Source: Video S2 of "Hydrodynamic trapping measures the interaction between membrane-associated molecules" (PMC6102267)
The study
The authors use suction through a micropipette held above a supported lipid bilayer on glass. The liquid flow drags on proteins anchored to the bilayer and can gather them locally. They relate the amount gathered to the flow strength to study how the proteins interact. There are no cells.

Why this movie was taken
It belongs to the tests of streptavidin under altered buffer conditions, high salt and low pH (given as 650 mM NaCl, pH 3.6), combined with photobleaching of trapped molecules. The streptavidin carries the dye Alexa Fluor 647 and is anchored to biotinylated lipids; brighter means more unbleached fluorescent protein. Bleached protein may be present but dark. One grey-scale panel, fluorescence microscopy, viewed in the bilayer plane. The printed clock runs from 0 to 1000 s, so about 10 s per frame. Scale bar 10 µm. The caption gives only the video number; exactly when suction and bleaching were applied relative to the clock is not stated.

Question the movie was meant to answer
Under these conditions, how does the distribution of labelled streptavidin, trapped or photobleached, change over time?

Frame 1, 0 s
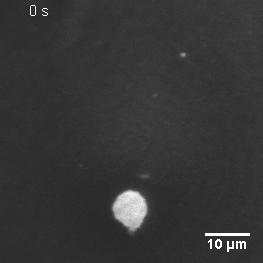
The system is a supported lipid bilayer, a fluid membrane on glass, carrying Alexa Fluor 647-labelled streptavidin held by biotinylated lipids. Streptavidin has four biotin sites, so each protein can hold more than one lipid anchor, yet on a fluid bilayer it can still diffuse sideways. Suction draws liquid inward along the membrane, and the drag on the protruding proteins carries them toward the pipette until diffusion and mutual repulsion balance the drag. Here high salt should screen charge, and pH 3.6 should change the charge of streptavidin itself, so contacts between neighbours may become attractive. In other work, streptavidin on biotinylated lipids forms two-dimensional crystals whose packing depends on pH. The test is whether gathered protein disperses, stays put or exchanges with its surroundings.

At 0 s the streptavidin is already strongly concentrated in one compact patch about 8 µm across, evenly bright with an abrupt edge and a small protrusion, while the surrounding bilayer carries only sparse protein. Diffusing molecules in a dilute trap should fade gradually outward, so this edge suggests a dense, cohesive phase, though display saturation could flatten the profile. The few faint specks are probably small clusters. One frame cannot show whether suction is on or whether the patch is fluid.

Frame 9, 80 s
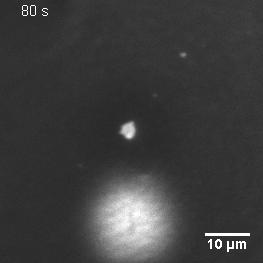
The streptavidin held in the first patch has now been released and is mixing back into the bilayer, while protein is being gathered about 20 µm away. The new compact patch appears by 70 s and is roughly 3.5 µm wide at 80 s, in a darker, depleted zone, so the pipette was probably moved there. A smaller move probably came first: between 10 and 50 s the held patch shifts about 3 µm, leaving a bright, blurred margin and then a faint cloud on the side it vacates, gone by 50 s.

The old patch keeps its sharp edge to 60 s, is softened at 70 s and by 80 s is a diffuse cloud about 16 µm across. That spreading suggests mobility on the order of 1 µm²/s or somewhat less, plausible for lipid-anchored protein. Any cohesion in the packed layer is therefore weak or quickly lost without flow.

At 70 s the rim outshines the centre, and by 80 s the released protein gives about 4.5 times the total fluorescence the patch gave at 60 s, although no source of extra protein is visible and the patch was not saturating the display. Packed Alexa 647 was thus probably strongly self-quenched and recovers on dilution, as other dyes do in supported bilayers (PMC11427787), though non-linear display could exaggerate the gain. Brightness would then underestimate how much protein is packed.

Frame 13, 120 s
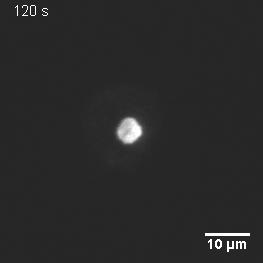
The trap keeps capturing mobile streptavidin and packing it at its limiting density. From 80 to 110 s the patch grows steadily and rounds up, and by 120 s it is about 5.5 µm wide, with more than double its area at 80 s. Its brightness rises little, as expected if newcomers join the edge of an already crowded layer, with drag holding it against diffusion. The slightly dimmer interior suits self-quenching but doesn't prove it.

The released protein keeps diluting until 110 s, its cloud broadening and losing roughly half its central brightness. This slower widening corresponds to only about 0.4 µm²/s, so the first, faster spread may include the loosening of the packed layer. As the cloud thins, a small dumbbell-shaped deposit begins to show where the first patch had been, so some of the protein there does not spread.

Between 110 and 120 s the cloud, the fixed clusters and the background signal disappear together. Diffusion cannot do this in 10 s; the illumination was probably narrowed to the trap, where a faint disc about 17 µm wide remains, so the protein outside is likely still there but unexcited. This may mark the start of bleaching, though the patch has not yet dimmed.

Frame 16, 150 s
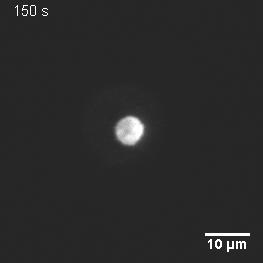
The trap is still gathering streptavidin, with no sign yet of net bleaching. From 120 to 150 s the patch widens from about 5.5 to 6.4 µm, adding roughly a quarter to a third to its area without an obvious loss of brightness. A steady supply of unbleached protein is therefore the simplest reading, although a loosening patch with less self-quenching could mimic part of it. This supports the idea that the dark surroundings still hold mobile fluorescent protein that is simply not illuminated.

The angular outline at 120 s becomes nearly circular by 140 s, so molecules at the edge can rearrange, as expected in a fluid layer pressed by inward flow. Attraction between neighbours could also round the edge, so shape alone does not separate the two.

The dimmer, off-centre interior stays in the same place almost unchanged. It says little about mixing, because part of it appeared when the light was narrowed at 120 s: one flank gained brightness relative to the other, so the beam itself is probably uneven. Whether molecules inside the patch exchange places therefore cannot be read here.

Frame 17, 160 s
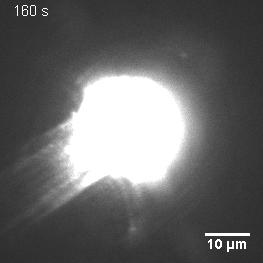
The trapped streptavidin is now probably being photobleached by a strong light pulse, so the huge bright area at 160 s is not a sudden gain or spread of protein. Between 150 and 160 s the signal jumps from a 6.4 µm patch to a fully saturated area about 25 µm wide, roughly fifteen times the area. Even at 1 µm²/s, released protein would move only some 6 µm in 10 s and would thin out, and suction could not deliver that much. The straight streaks on one side are more likely light scattered by the pipette than streams of protein.

Dilute streptavidin around the patch probably contributes to the glow and would be bleached too, but saturation hides both the patch and its loss of fluorescence. The narrowed illumination from 120 s now looks like preparation, with effective bleaching starting between 150 and 160 s. Whether suction still holds the patch cannot be read here.

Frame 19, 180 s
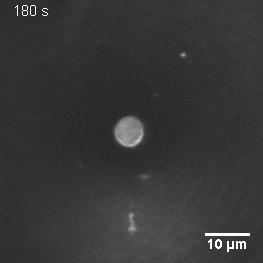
The trap appears to have held its streptavidin through the light pulse, leaving a compact disc that is still partly fluorescent. At 180 s the disc is about 6.7 µm wide and sharp-edged, close to its size at 150 s. Protein free to move at about 0.4 µm²/s would have blurred over several micrometres in 20 s, so drag probably kept it packed, though cohesion is not excluded. The glow persisted and slightly widened at 170 s, then vanished by 180 s, as expected from a light pulse and not from spreading protein.

The disc is now moderately bright, its interior signal lower by roughly 40%, which suits incomplete bleaching, with relief of self-quenching possibly hiding some loss. Its brightest part is a thin arc along one edge, possibly unbleached newcomers that have not mixed inward, although uneven bleaching could also produce it.

The fixed clusters and faint remains of the released cloud reappear, supporting the view that they were merely unlit. The dumbbell-shaped deposit now stands out at the first patch's site, so a little protein stayed there. The dark zone around the disc probably combines depletion by flow with bleaching.

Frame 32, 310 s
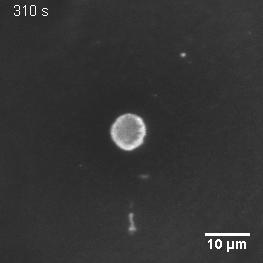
The trap keeps adding fresh streptavidin to the outside of the patch, and the bleached core takes up almost none of it. Between 180 and 310 s the disc grows from about 6.7 to 8 µm, a gain of roughly 40% in area, fastest at first. The arc seen at 180 s spreads around the edge, nearly closing by 240 s, then brightens and thickens to about 1 µm. This supports the earlier guess of unbleached newcomers.

At about 0.4 µm²/s, newcomers would reach the centre of the disc in roughly 10 s; after 130 s the core is no brighter, so its mobility is probably at least a hundred times lower. The layer thus behaves like a jammed or solid sheet, weakening my earlier fluid reading. Short teeth pointing inward on one flank may be limited entry, perhaps along cracks. Earlier dispersal means this arrest can be reversible, so flow-driven crowding may suffice, though attraction could help.

The rim is thickest partly toward the old cloud, which fades by about 270 s through dilution and perhaps capture.

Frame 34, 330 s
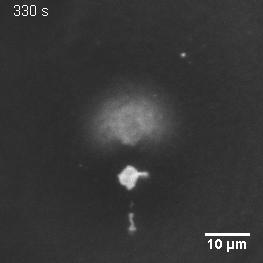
The trap has let go of the layered patch and is re-collecting streptavidin about 10 µm away, where the pipette was probably moved. The unexposed rim comes apart first: at 320 s it has loosened into a ring about 12 µm wide, while the bleached core keeps nearly its earlier size and a ragged border. The ring is brighter as well as broader, and the total signal at the old site roughly triples within 10 s, which dilution alone cannot produce, so relief of self-quenching gains support.

By 330 s the rim protein has thinned into a cloud 18–20 µm wide that matches the core's brightness and so masks most of it. The core itself keeps its brightness, while the ring around it has lost well over half its signal, and a ragged stretch of its edge still shows where the cloud is thin. The core has therefore probably stayed in place. If so, packing under flow is enough to hold the rim but does not explain the core, and the light pulse may have linked its molecules or stuck them to the glass.

The new patch grows from about 3 to 5 µm in 10 s, and the cloud's near side is hollowed out, so it probably feeds on released protein. Its arm follows a pre-existing fixed streak, perhaps a bilayer defect.

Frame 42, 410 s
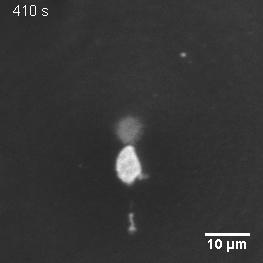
The light-exposed streptavidin core turns out to be a lasting, immobile sheet, while the unbleached protein around it leaves. As the cloud thins from 340 to 380 s by dilution and capture, the core emerges as a disc about 5.5–6 µm wide and stays in place to 410 s, its interior almost unchanged in brightness. Free protein at about 0.4 µm²/s would have spread roughly 11 µm by then. The core's border is softer than in the flow, fading over about 2 µm, so some molecules at its margin may have loosened or left. The unexposed first patch dispersed after release, so light-induced crosslinking, probably through reactive oxygen, now best explains the arrest and also why newcomers could not enter. Adhesion to the glass may add to it.

The new patch is still mobile. It grows slowly to 380 s; then, by 410 s, it stretches toward the core to about 9 by 6 µm, leaving only a faint remnant of its arm. This reshaping suggests the pipette is being moved back toward the core, which the patch's tip now reaches.

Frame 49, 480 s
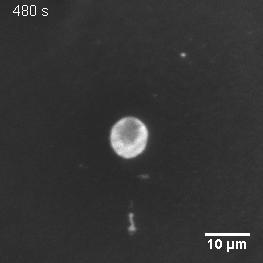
The mobile streptavidin flows around the light-exposed core and encloses it without mixing in, so the trap now holds a fluid layer and a solid-like sheet side by side. The bright patch abuts the core by 420 s, sends horns up both flanks from 430 s and closes a thin rim over the far side by 470 s. By 480 s the two form a nearly round disc about 8.5 by 9 µm, as expected if the pipette was moved back toward the core.

The disc's area roughly equals that of the patch and core at 410 s, so the mobile protein mainly rearranged beside the core, not over it, with little net capture. The core stays put and remains off-centre, even though flow pulled the mobile protein several micrometres; this strengthens the case for pinning to the glass. Its dim area narrows from about 6 to 5 µm, perhaps by compression or limited mixing at its edge. The streak left behind still suits a fixed defect.

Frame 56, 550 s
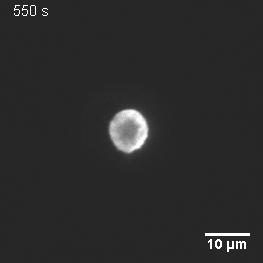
The mobile streptavidin recentres around the light-exposed core, which stays where it was. Between 490 and 530 s, protein drains from the broad bright side and fills in the thin far rim. The whole disc shifts about 1.5 µm, while the core moves less than about 0.5 µm and ends up near the middle. The pipette was probably nudged over the core, so the flow carried the fluid layer with it. That the core did not follow adds support for pinning to the glass, though a core already near the flow centre would feel little net drag. Its interior stays dim, so exchange with the surrounding layer remains very slow.

The disc gains only about 10% in area, reaching roughly 8.7 by 9.7 µm, so rearrangement dominates over capture. By 540 s the fixed clusters and streak vanish together while the disc stays bright, as at 120 s. The illumination was probably narrowed again, perhaps to prepare another light pulse; no bleaching is visible yet.

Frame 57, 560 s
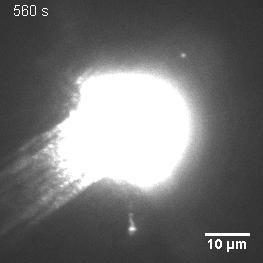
The trapped streptavidin is now probably receiving its second strong light pulse, and this time the mobile layer around the core is exposed as well. Between 550 and 560 s the signal jumps from a disc of about 9 µm to a saturated area 25–29 µm across, roughly eight times the area. As at 160 s, this is too fast and too bright for protein spreading at 1 µm²/s or less, and the straight streaks on one side again suggest light scattered by the pipette. The narrowed illumination from 540 s therefore does look like preparation.

Two compact spots outside the glow, probably fixed clusters, are visible again, so stray light reaches the surrounding bilayer. Saturation hides the disc, so neither bleaching nor retention can be judged yet.

The pulse offers a test: if light crosslinks packed streptavidin, the formerly mobile layer should afterwards be dimmer, exclude newcomers and stay put on release, as the core did.

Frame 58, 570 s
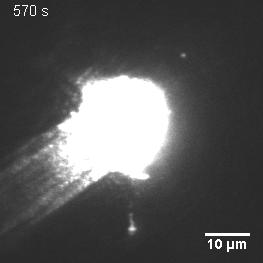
The exposed streptavidin is probably losing its fluorescence as the light pulse continues. Between 560 and 570 s the saturated area retreats by about 4–5 µm on the side away from the streaks, and the surrounding haze fades. The streaks and the edge beside them barely change, and the two fixed clusters keep roughly their brightness. A dimmer lamp should have weakened all of these together, so a bleachable part of the glow is more likely fading while scattered light, which does not bleach, persists. A slight shift of the beam could contribute.

Bleaching would have to outpace the delivery of fresh protein, which is plausible because streptavidin around the disc is exposed as well. The retreat does not mean that protein is moving inward. The ragged edge and small lobe now exposed are probably scatter too, since they lie outside the 9 µm disc. The mobile layer and core remain hidden, so the crosslinking test is still open.

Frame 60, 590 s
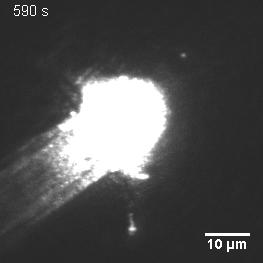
The light-exposed streptavidin probably keeps bleaching, but the visible loss is now slow. From 570 to 590 s the saturated area retreats only about 0.5–1.5 µm on the side away from the streaks, against 4–5 µm in the previous 10 s, and the haze beyond it fades almost to background. That slowing fits a bleachable part of the glow running out and leaving mostly scattered light, although saturation makes the edge a poor measure of the protein that remains. The fixed clusters hold their brightness and the streaks barely dim, so a failing lamp remains unlikely. Small dark gaps opening among the streaks next to the glow suggest that some light there also came from the bleaching protein.

This pulse has lasted at least 30 s, whereas the first was seen only at 160 and 170 s. If light does crosslink packed streptavidin, the mobile layer should have received a comparable or larger dose, at similar intensity. Its state is still hidden.

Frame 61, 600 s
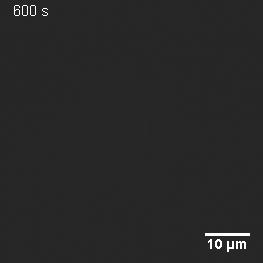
The second light pulse on the trapped streptavidin has ended, and between 590 and 600 s practically every signal is lost: the saturated glow, the streaks and both fixed clusters. The streaks and clusters had barely dimmed over the previous 30 s, and scattered light does not bleach, so the strong light must have been cut. Protein release cannot explain the darkness either, because a fluorescent layer set free 10 s earlier would still be a visible cloud.

Whether the trapped protein is bleached is not settled. The excitation may be fully blocked, hiding intact fluorophores. Alternatively, weak, narrowed light as at 540 s may still be on, which would leave the clusters unlit while a thoroughly bleached disc and its surroundings stay dark. A trace barely above the camera floor, about 3.5 µm long, lies at one flank of the disc and nowhere else, which leans toward weak light and a little fresh protein arriving there. The long pulse makes deep bleaching plausible. If the clusters return without the disc, bleaching gains support. Retention and crosslinking remain untested.

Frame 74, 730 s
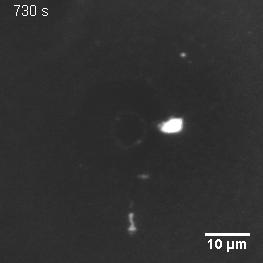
The second light pulse has turned the whole streptavidin disc dark, but whether it has also immobilised the layer that was still mobile before is not yet clear. By 610 s the fixed clusters are back while the disc is dark, so bleaching is confirmed; the rim's brightest beads lie where a trace glimmered at 600 s, so weak, narrowed light was probably on during that blackout. Fresh protein collects only as a thin, beaded rim about 8 µm across, which brightens to 640 s but does not fill the interior. The interior stays very slightly brighter than the depleted bilayer around it, a hint that weakly fluorescent protein remains there, though glare from the rim may contribute. The beads may mark a rough edge or cracks.

By 650 s the pipette has probably moved sideways: a compact patch forms against one edge, indented at 660 s where it meets the disc, while rim protein on the far side escapes as a faint haze. By 680 s the patch stands clear, then grows slowly to about 5 µm long, probably fed by rim and surrounding protein.

A faint outline remains in place to 730 s, much wider than the old core. It marks only where the rim lay and could be residue stuck to the glass; dark protein inside it could leave unseen, so crosslinking of the mobile layer is possible but not shown.

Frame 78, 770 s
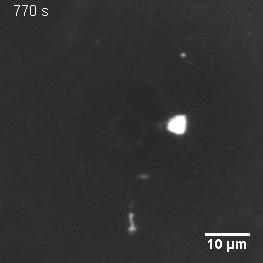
The recaptured streptavidin is still fluid and simply rearranges in the trap, while the light-exposed disc about 10 µm away stays where it was left. Between 730 and 740 s the patch contracts from about 5 by 3.5 µm to a blunt wedge a little over 4 µm across. Its centre shifts roughly 1 µm away from the disc at similar area. Such a quick, area-conserving change suggests a small pipette movement, with drag repacking the same molecules. Growth to 770 s is then only about 10%, so supply is low, as expected in bilayer already depleted by trapping and bleaching.

A small tail left on the disc-facing side fades by 770 s, probably through recapture or diffusion. The patch's flat far edge moves with it, which argues against a fixed barrier.

The disc's outline keeps its size, but its beads dim while the fixed clusters do not, so the last fluorescent rim protein is probably detaching or bleaching. The outline's persistence supports an immobile sheet, but the dark interior still cannot be seen directly.

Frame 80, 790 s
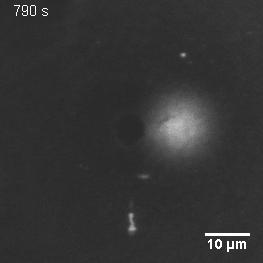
The trapped streptavidin has been released and is diffusing back into the bilayer, so this freshly gathered patch was held by flow, not by permanent bonds. The sharp 4 µm wedge becomes a saturated cloud about 10 µm wide by 780 s and a dimmer one about 15 µm wide by 790 s, consistent with mobility of roughly 0.4–0.5 µm²/s. Its total fluorescence rises about fivefold in these 20 s, again as expected if packed dye was self-quenched and recovers on dilution, although saturation of the patch exaggerates the gain. No new patch forms, so suction was probably stopped or the pipette lifted.

The spreading protein now reaches the twice-exposed disc and stops at its near edge, revealing a dark silhouette at least 6 µm wide, within the earlier outline. Free bilayer would have let the cloud in, so this is the most direct evidence yet that packed bleached streptavidin remains there and excludes newcomers, although damaged bilayer could also exclude them.

A short, sharp step persists on the cloud's disc-facing flank. Free diffusion should erase it, so a bilayer defect or slowly dissolving protein is likely.

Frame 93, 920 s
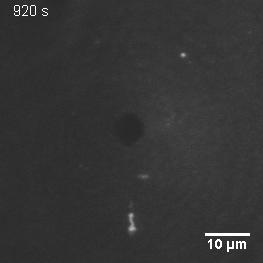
The released streptavidin dilutes almost back into the surrounding bilayer, while the twice-exposed area keeps excluding it. The cloud loses most of its brightness by 830 s, then fades more slowly to a faint glow by 920 s; its widening up to 840 s fits two-dimensional diffusion at about 0.4 µm²/s. No new patch forms, which supports suction being off.

As protein spreads past the exposed disc, the whole silhouette emerges, about 6.5 by 7 µm and sharp-edged. It neither fills nor visibly shrinks, although at this mobility protein could cross it in about half a minute. Without flow to hold it, a lasting sheet of linked, bleached streptavidin remains likely; damaged bilayer would also look empty. The silhouette is about 1 µm wider than the old core was after its first release but covers only about half of the full disc of 550 s, so at most a narrow margin of the mobile layer was immobilised and the rest has probably dispersed unseen.

Faint specks mark where the step lay. They shrink as the cloud thins, so slowly dissolving protein fits as well as clusters stuck at a defect.

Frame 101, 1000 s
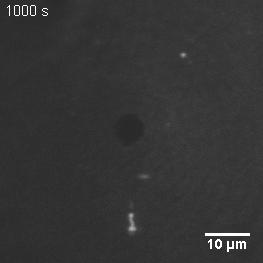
The free streptavidin has nearly evened out across the bilayer, while the twice-exposed area still admits no visible fluorescent protein. The remaining glow beside it flattens slowly from 920 to 1000 s, and no patch re-forms, so diffusion alone appears to be acting. The silhouette keeps its sharp edge and its size of about 6.5 µm, more than 200 s after the last release. The sheet therefore neither dissolves nor exchanges measurably. Damaged bilayer remains possible, but the core's lasting fluorescence after the first pulse favours retained protein.

The specks where the step lay dwindle to one faint spot by about 970 s while the fixed clusters persist, which favours slowly dissolving protein for most of them.

In this buffer, then, flow-packed streptavidin disperses readily unless strongly illuminated; light-induced crosslinking probably makes it last. Without another buffer for comparison, the movie cannot say how much salt or pH contributes.

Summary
Streptavidin anchored to lipids diffuses in the bilayer until suction-driven flow drags it inward and packs it into a sharp-edged patch; when the flow moves away or stops, the patch should disperse. The patch present at 0 s shifted about 3 µm by 50 s, was released after about 60 s and spread, at roughly 0.4 µm²/s once loosened, while a second patch gathered about 20 µm away. A probable strong light pulse at 160–170 s left a partly bleached disc at 180 s. Fresh protein then collected around it as a rim without filling the core. When the trap moved, at 320–330 s, the rim dispersed but the core stayed, and from about 420 s the returning mobile protein enclosed it (550 s). A second pulse, at 560–590 s and followed by a blackout at 600 s, left the disc dark by 610 s. Protein gathered nearby afterwards was released by 780 s and had nearly evened out by 1000 s, except for a sharp dark area that admitted none.

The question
The movie answers it partly. It clearly shows two behaviours: streptavidin not exposed to the strong light packs under flow and largely disperses within tens of seconds of release (70–110 s, 780–920 s), whereas the region exposed while trapped stays put and scarcely exchanges with its surroundings (180–310 s, 340–410 s, 790–1000 s). Light-induced crosslinking probably explains the difference. Whether the second pulse immobilised the mobile layer is doubtful: the final silhouette, about 6.5 µm wide, nearly matches the 180 s disc in size and position and covers only about half of the disc at 550 s. Saturation and the blackout hide the bleaching itself (160–170 s, 560–600 s). With no comparison buffer in this movie, the roles of salt and pH remain unknown.

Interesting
1. The exposed area became a lasting barrier to mobile streptavidin. The core's residual fluorescence makes retained protein likely; whether it is crosslinked, pinned to the glass or both is less certain. Repeating the pulse with an oxygen scavenger, running protein gels, and adding a second lipid dye to check that the bilayer is intact would separate these.

2. Packed protein brightened each time it was released: total signal rose about 4.5-fold between 60 and 80 s, threefold from 310 to 320 s and about fivefold from 770 to 790 s. Packed Alexa 647 probably quenches itself, so brightness badly underestimates density in the trap. I am fairly confident, because the 60 s patch was not saturated, though a non-linear display or stacking could add to the effect. Fluorescence lifetime, or a lower labelled fraction, would test it.

3. A dumbbell-shaped deposit remained where the first patch had been. It shows from 110 s, as the released cloud thins, to 1000 s, although no strong pulse was centred there. Its lower end matches the protrusion at 0 s. It could be protein aggregated by packing or stuck to a defect that was already there; I cannot tell. Imaging before trapping, repeated at fresh sites and in neutral, low-salt buffer, would decide.

